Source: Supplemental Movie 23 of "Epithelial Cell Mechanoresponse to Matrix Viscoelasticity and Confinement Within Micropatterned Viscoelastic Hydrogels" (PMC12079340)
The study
The authors make polyacrylamide hydrogels whose stiffness (about 0.3 or 3 kPa) and stress relaxation (elastic or viscoelastic) are set independently, coat them with fibronectin either uniformly or as narrow lines, and test how single human breast epithelial cells (MCF-10A) spread, adhere and migrate on them.

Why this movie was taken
It is the soft elastic (Soft E, about 0.3 kPa) case of the line-confined migration experiments; companion movies show the other gels. Cells were plated about 24 h earlier on 5 µm wide fibronectin lines and treated with mitomycin C for 1 h before filming to block division. Single panel: DIC in grey, DNA in blue. The lines are not marked in the frames. Images were taken every 3 min for 15 h; printed clock in hh:mm; scale bar 100 µm. The black corners lie outside the image.

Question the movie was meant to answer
How do single epithelial cells confined to narrow adhesive lines on a soft elastic gel behave over 15 h, in shape, position and any movement?

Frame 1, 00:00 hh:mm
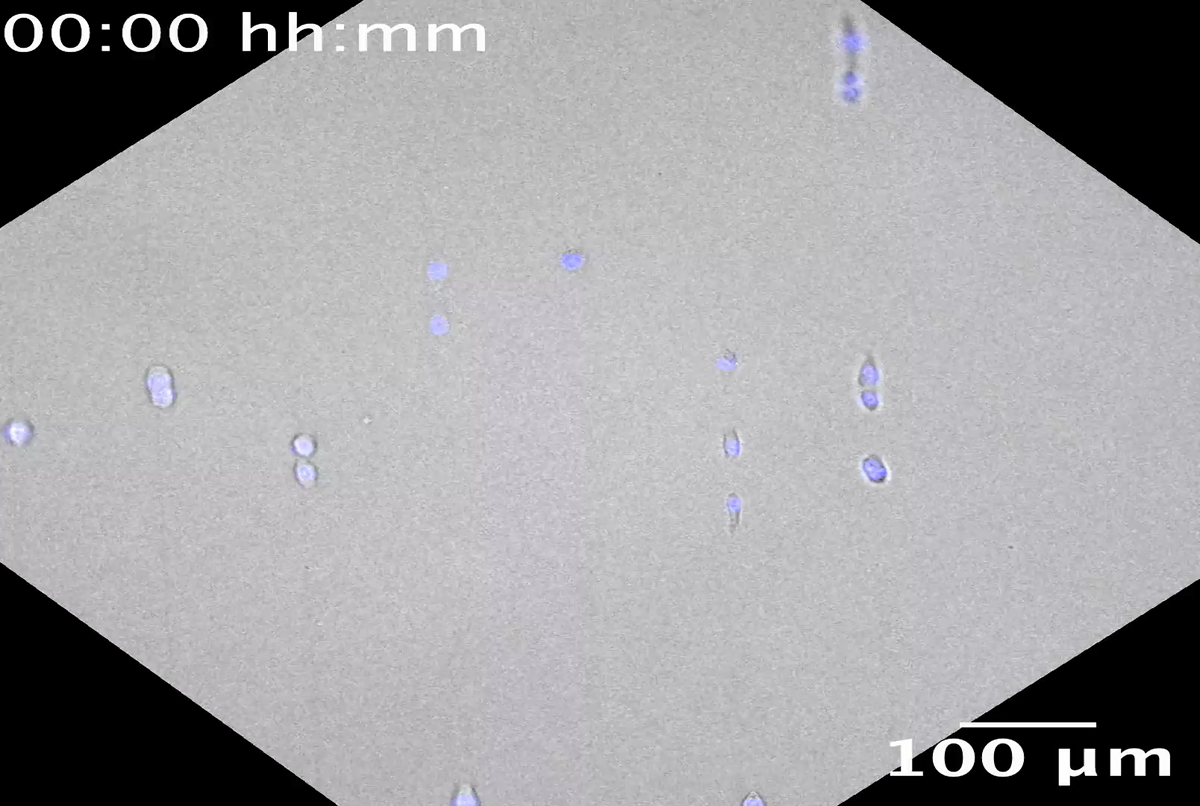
MCF-10A cells, a non-tumour breast epithelial line, grip fibronectin through integrins, which link to actin through adhesion complexes. Myosin II pulls on these adhesions while actin polymerisation pushes protrusions forward, and the gel's resistance helps determine whether adhesions mature. In other systems, many cells stay small and rounded on soft matrices, probably because forces build too slowly to stabilise adhesions [PMC7482025]. An elastic gel stores the force and springs back, whereas a viscoelastic one dissipates part of it. The 5 µm line, narrower than a cell, leaves essentially one axis for spreading and crawling. The experiment asks whether cells can polarise and move under these conditions. Mitomycin C crosslinks DNA to block division, so new positions should mainly reflect migration.

After a day on the gel, most cells are short ovals lying along their columns, about 25–40 µm long; the frames are stretched roughly 1.5-fold across the columns, so the cells look rounder than they are. Little of the body reaches beyond the nucleus, so spreading is weak. A few have polarised: the lowest cell of a three-cell column, about 40 µm long, extends a tail along the column, and the upper cell of a neighbouring pair tapers to a point. Nuclei sit in columns roughly 100 µm apart, which probably mark the unseen lines. Several cells touch in pairs, perhaps sisters from divisions before treatment or cells that met on a line. The two left-central nuclei show almost no cell outline, so those cells may be very flat or already damaged. One frame cannot show whether any are moving.

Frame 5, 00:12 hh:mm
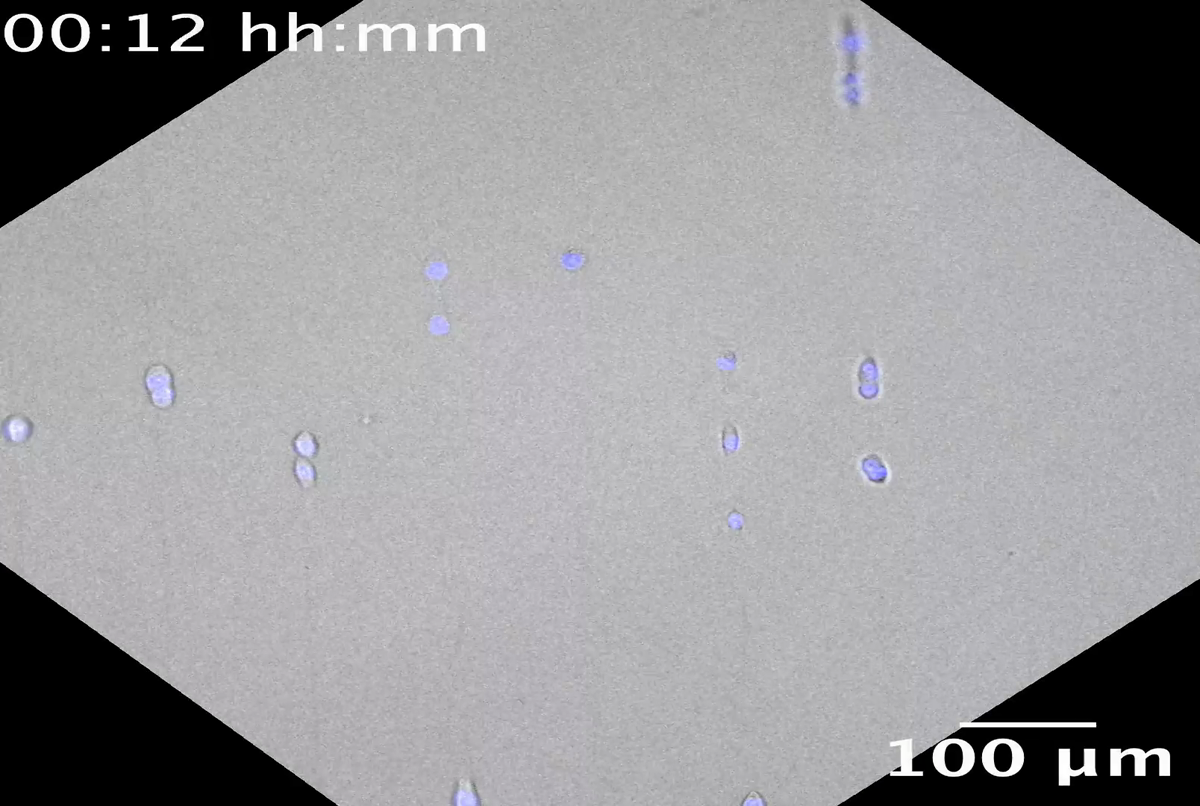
The lowest cell of the three-cell column pulls its body into its own extension. Its nucleus advances about 18 µm in 12 minutes along the column, roughly 90 µm/h, while the extension's far end stays roughly in place and the cell finishes short, with a slight trailing taper. The "tail" in the first note was therefore probably a leading protrusion. The likely mechanism is inchworm-like: front adhesions held while actomyosin contraction drew the nucleus and rear forward. Contraction after partial loss of adhesion could also shorten the cell, and no new protrusion yet shows that it will keep going.

In the neighbouring pair, the lower nucleus moves about 11 µm toward its partner, whose nucleus advances only about 4 µm and whose tapered end barely moves, so the pair shortens mainly from behind. The partner may be pulling through a cell–cell junction, or the lower cell may be crawling.

Most other cells hardly move. Even on this soft gel, then, a few weakly spread cells can move in short bursts along the presumed lines.

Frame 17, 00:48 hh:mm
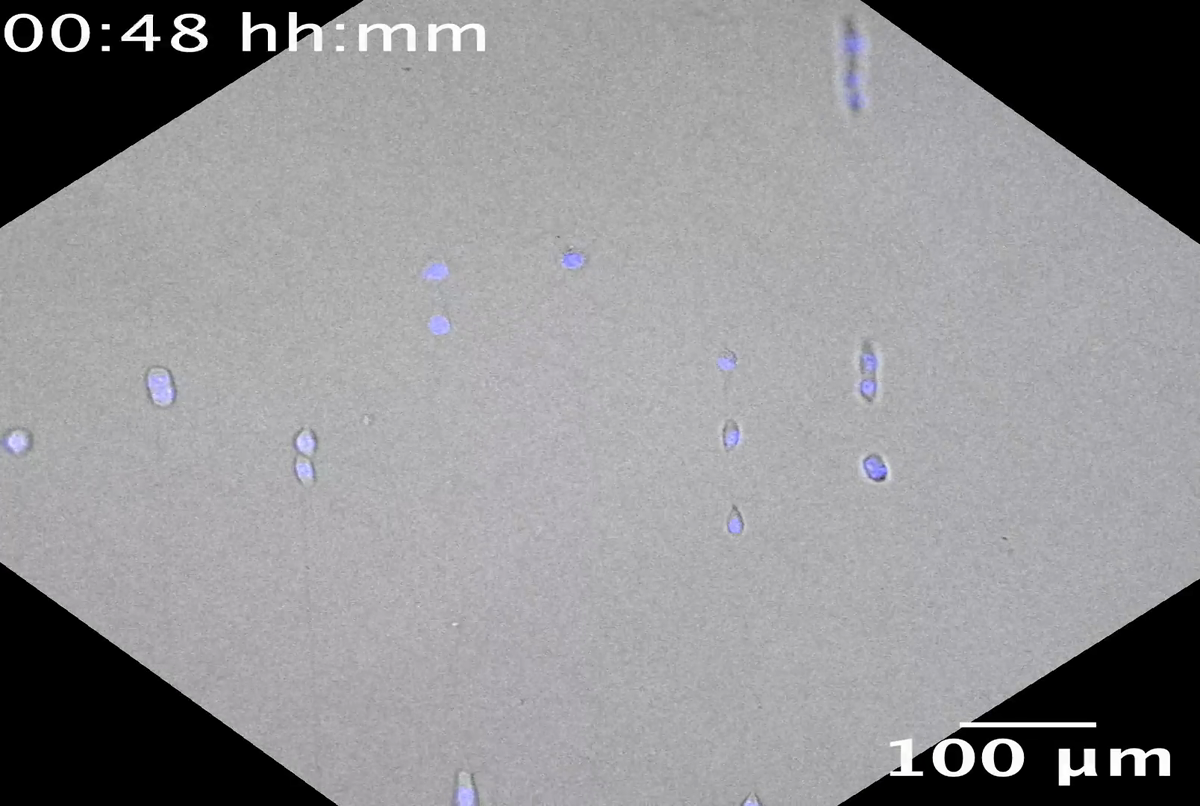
Migration stays episodic: a cell shifts by about one nuclear length, then stops. The oval cell at the far left slips about 5 µm one way by 00:24, then points a thin tip the other way and slides about 18 µm along its column by 00:42, where it pauses. This suggests that a cell need not spread far to move; a short protrusion followed by contraction could be enough, with weak adhesions limiting each step.

The pair beside the three-cell column completes a cycle. Its trailing cell closed up earlier; now the leading cell stretches and carries its nucleus about 10 µm forward while its partner advances only about 3 µm and briefly sends a thin point backward. Such alternation fits two cells joined by a junction, though independent crawling remains possible.

The lowest cell of the column keeps moving away for another 10 µm or so until 00:24, then sends a pointed extension back toward its neighbours and begins to follow it, so its earlier contraction did not leave it permanently shortened. The large single cell below the pair, and most others, barely move.

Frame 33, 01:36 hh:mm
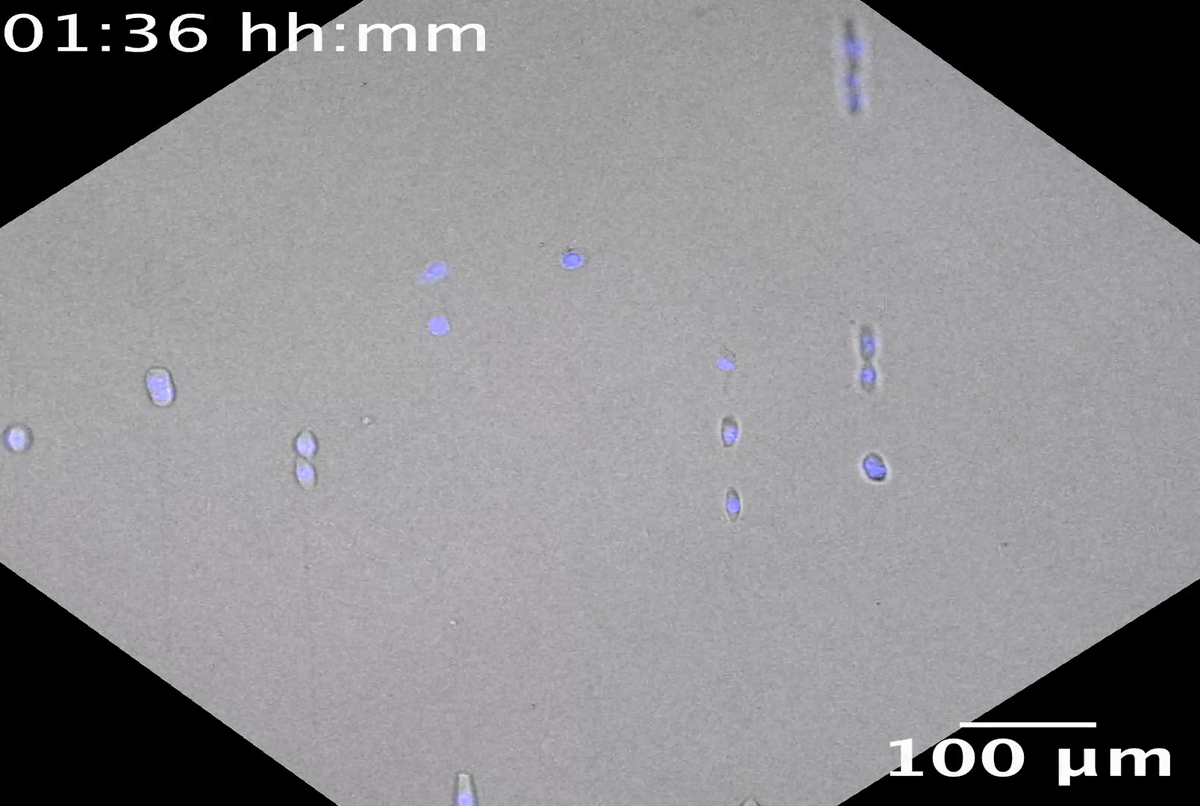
Two groups now crawl for longer than the burst-and-stop pattern I described. The lowest cell of the three-cell column follows its pointed extension toward its neighbours, its nucleus advancing about 22 µm and slowing only near the end. It finishes as a short spindle about twice as long as wide, tapered at both ends, so on this soft gel a repolarised cell can sustain nearly 30 µm/h without spreading much. Protrusion and contraction are probably better balanced here, each small advance being followed promptly by the rear.

The neighbouring pair keeps its direction. Both cells advance at first, then the trailing cell stalls by about 01:15 while the leader continues, covering roughly 19 µm against 12 µm. Their nuclei separate from about 27 to 34 µm and the contact narrows to a waist. That fits a cell–cell junction being stretched as the leader pulls, though the leader may simply be crawling away.

The far-left cell gives back about 12 µm of its last step by 01:15 and then turns again, so it shuttles rather than travels. The large cell below the pair and most others stay put, so motility differs strongly between cells on the same gel.

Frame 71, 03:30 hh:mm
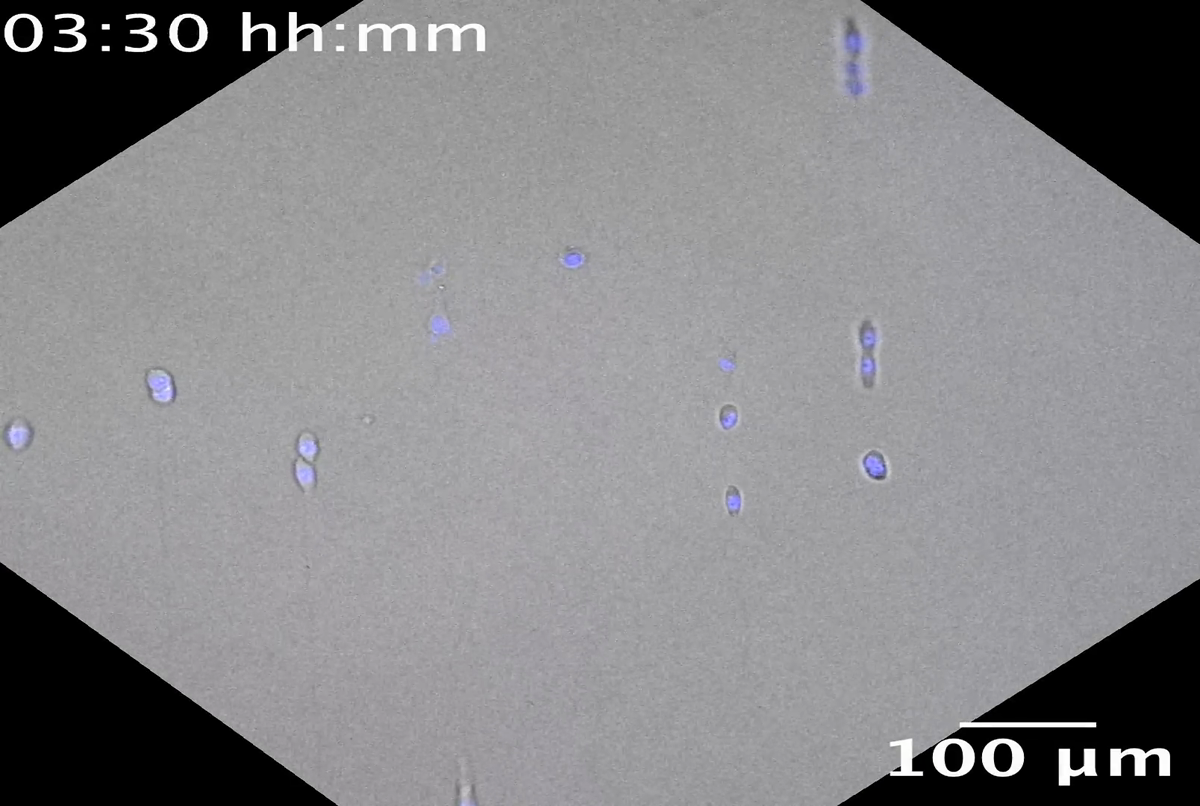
Motility passes from cell to cell rather than stopping. In the three-cell column the earlier crawler stalls, while the middle cell, so far nearly quiet, moves about 16 µm away from it, mostly by 02:30, and then sits shortened. The two never visibly touched, so contact repulsion is unlikely; each cell probably polarises on its own and then loses its front.

The neighbouring pair stays joined. Its leader surges about 7 µm by 02:00, slips back about 9 µm toward its partner by 02:30, then goes forward again, while the trailing cell gains about 10 µm in all, so the nuclei draw closer, from about 34 to 29 µm. The slip favours a junction under tension over a leader crawling away. The blurred chain at the far upper end likewise shortens as its rear pulls in by about 10 µm, mainly between 02:30 and 03:00. At the lower edge, a cell withdraws almost out of view by 02:15, then returns behind a thin protrusion, suggesting that polarity can reverse along a line.

The uppermost nucleus of the left-central column, with little visible cell outline, sheds a patch of DNA signal to one side, and both fade while the intact nuclei elsewhere keep theirs; that cell is probably dying or dead.

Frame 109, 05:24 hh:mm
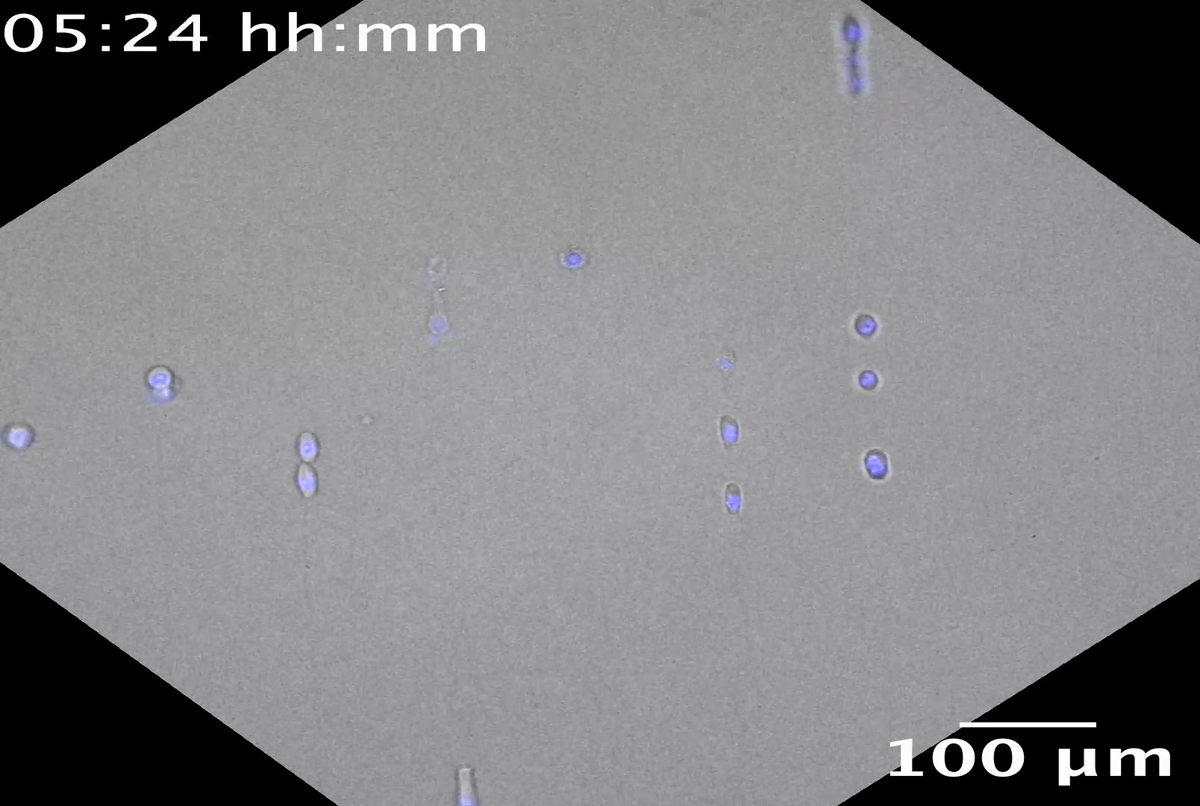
The joined pair pulls itself apart. At 03:48 its nuclei are about 36 µm apart; the contact is then drawn into a hair-thin strand, still visible at 04:03 when they are about 57 µm apart, and gone at 04:06. By 04:09 the two are round bodies about 62 µm apart, having moved outward by similar amounts. Each cell was probably anchored at its outer end and shortened towards that anchor as the contact gave way, which supports tension across it, with the elastic gel perhaps springing back too. Neither cell repolarises over the next 75 minutes, and the gap narrows only a few µm. On this gel, then, losing a partner seems to cost these cells their elongated shape, though loss of matrix adhesions could also explain the rounding.

On the line next to the far-left cell, the large two-nucleus body collapses within three minutes of 04:06, from about 40 to 27 µm long. One nucleus stays sharp; the other soon reappears as a blurred patch against its end, so one of two tightly joined cells has probably let go of the gel and now hangs from its partner.

In the three-cell column, the middle cell lengthens and reverses about 13 µm towards the stationary lowest cell, mostly after 04:45. DNA signal fades in the column's uppermost cell and in both left-central cells while other nuclei keep theirs, so more than one cell is probably dying.

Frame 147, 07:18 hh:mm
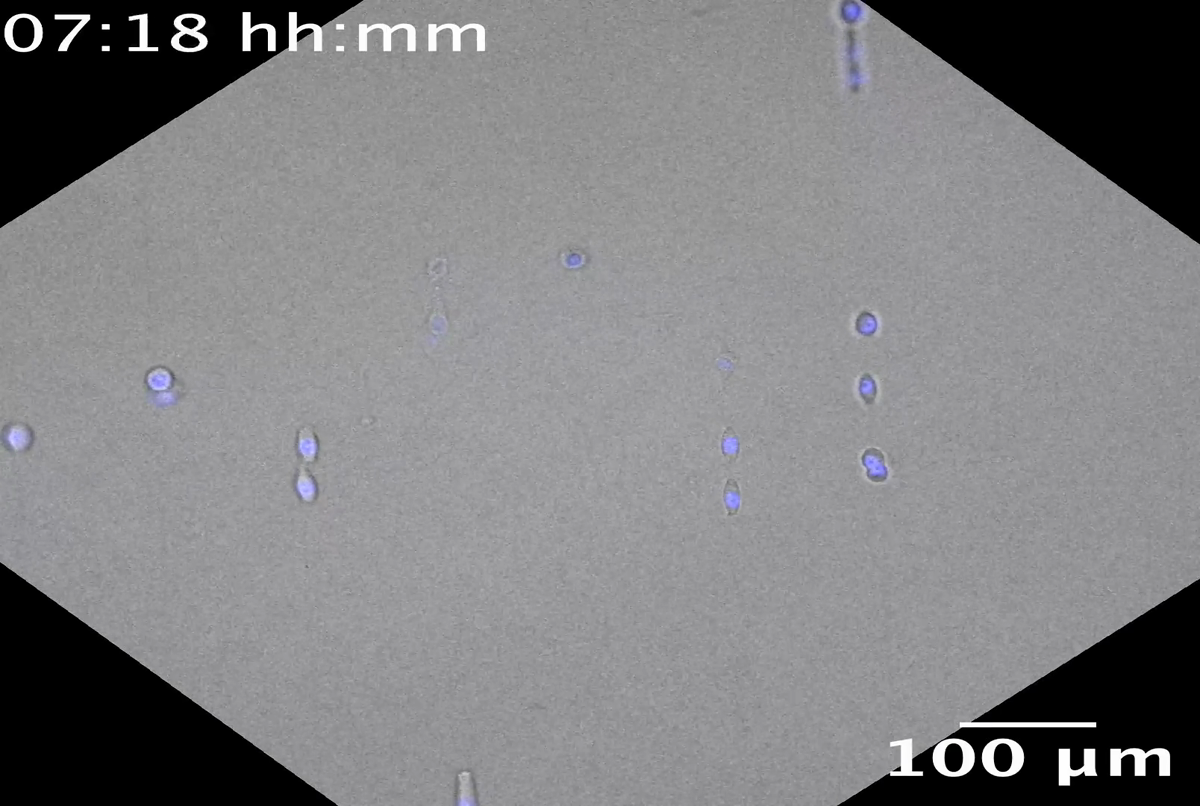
Cells that had rounded up can restart. In the broken pair, the lower cell shifts about 8 µm further from its former partner and by 07:00 has become a spindle tapered at both ends, while the partner stays round. I linked rounding to loss of the junction; for this cell the effect is temporary, so it probably kept enough matrix adhesion to repolarise alone.

The left pair's contact gives way twice. Its nuclei are already about 40 µm apart and the contact is narrow when, between 06:21 and 06:24, the lower cell's inner end snaps back, its nucleus jumps about 4 µm and a gap opens. The cell reaches its partner again by about 06:36, lets go once more between 07:06 and 07:09, and is reaching back by 07:18. The upper cell barely responds, so the lower cell's own grip or contact probably failed, and a thread too fine to resolve may persist. Losing contact need not round a cell up.

The middle cell of the three-cell column waits until about 06:03, then advances some 12 µm in small steps towards the nearly stationary lowest cell, shortening in its last step, as if contraction drew the body forward. In the far upper chain the lead cell advances about 24 µm while those behind gain less than 10.

The large "single" cell becomes two-lobed, with paired DNA spots: probably two tightly joined cells, though a binucleate cell is possible. The faded cells show no recovery, and the isolated central cell has lost about half its DNA signal without moving.

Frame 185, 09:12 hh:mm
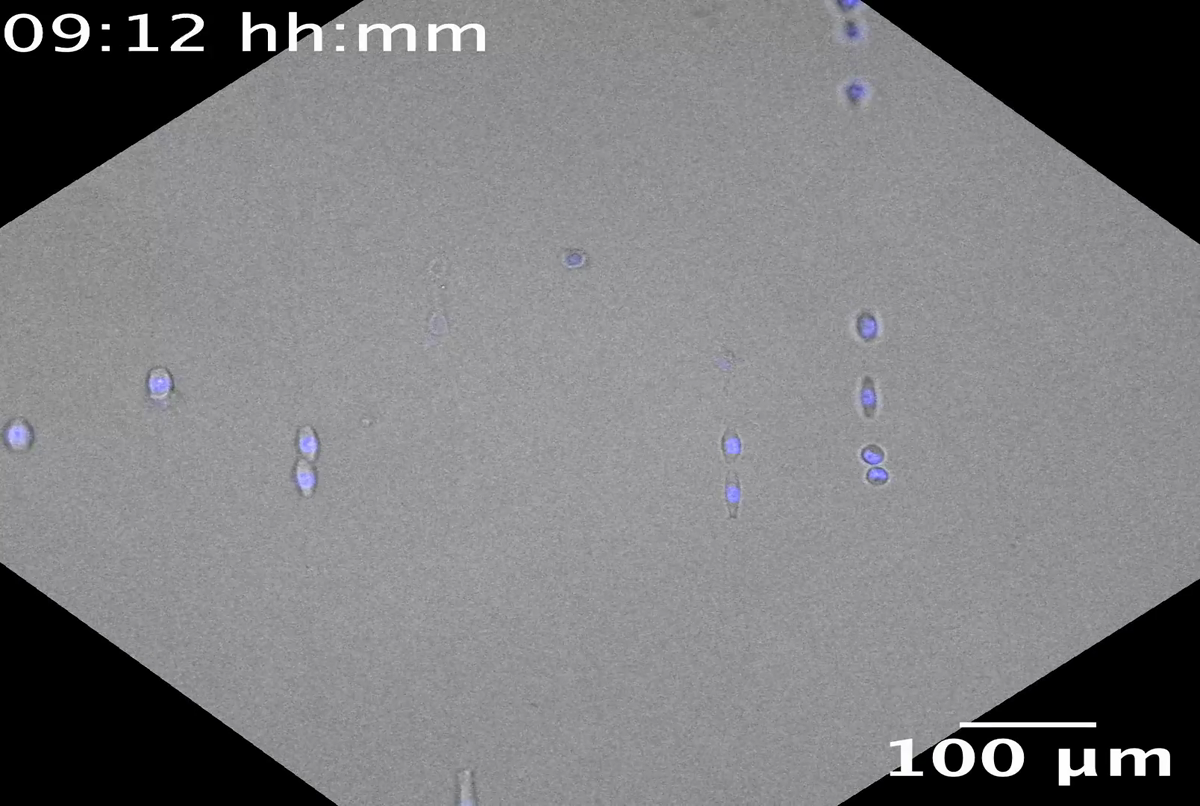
Cell contacts carry load here, and some fail. The far upper chain stays stretched until about 08:33; by 09:00 its rear cell has shortened backward while the next has shifted forward, their nuclei going from about 26 to nearly 60 µm apart. This second rapid, opposite-directed separation strengthens the case that neighbours pull on each other through junctions while gripping the line at their outer ends, although blur obscures the contact itself.

The left pair closes its gap again. The lower cell re-extends by about 07:30, bringing the nuclei to about 41 µm; they part to about 45 µm by 08:30, then close to 39 µm, mostly through the lower cell. Contraction probably alternates with extension without net travel.

The two-lobed body resolves into two round cells, so it was not one binucleate cell. They were probably already separate, though a late cytokinesis escaping mitomycin cannot be excluded. Above them, the broken pair's lower cell lengthens and advances about 12 µm, mainly around 08:00–08:30, confirming that it can crawl without a partner.

Next to the far-left cell, the blurred nucleus of the lifted cell vanishes by about 09:00, probably because that cell died or floated off, while its former partner stretches along the line.

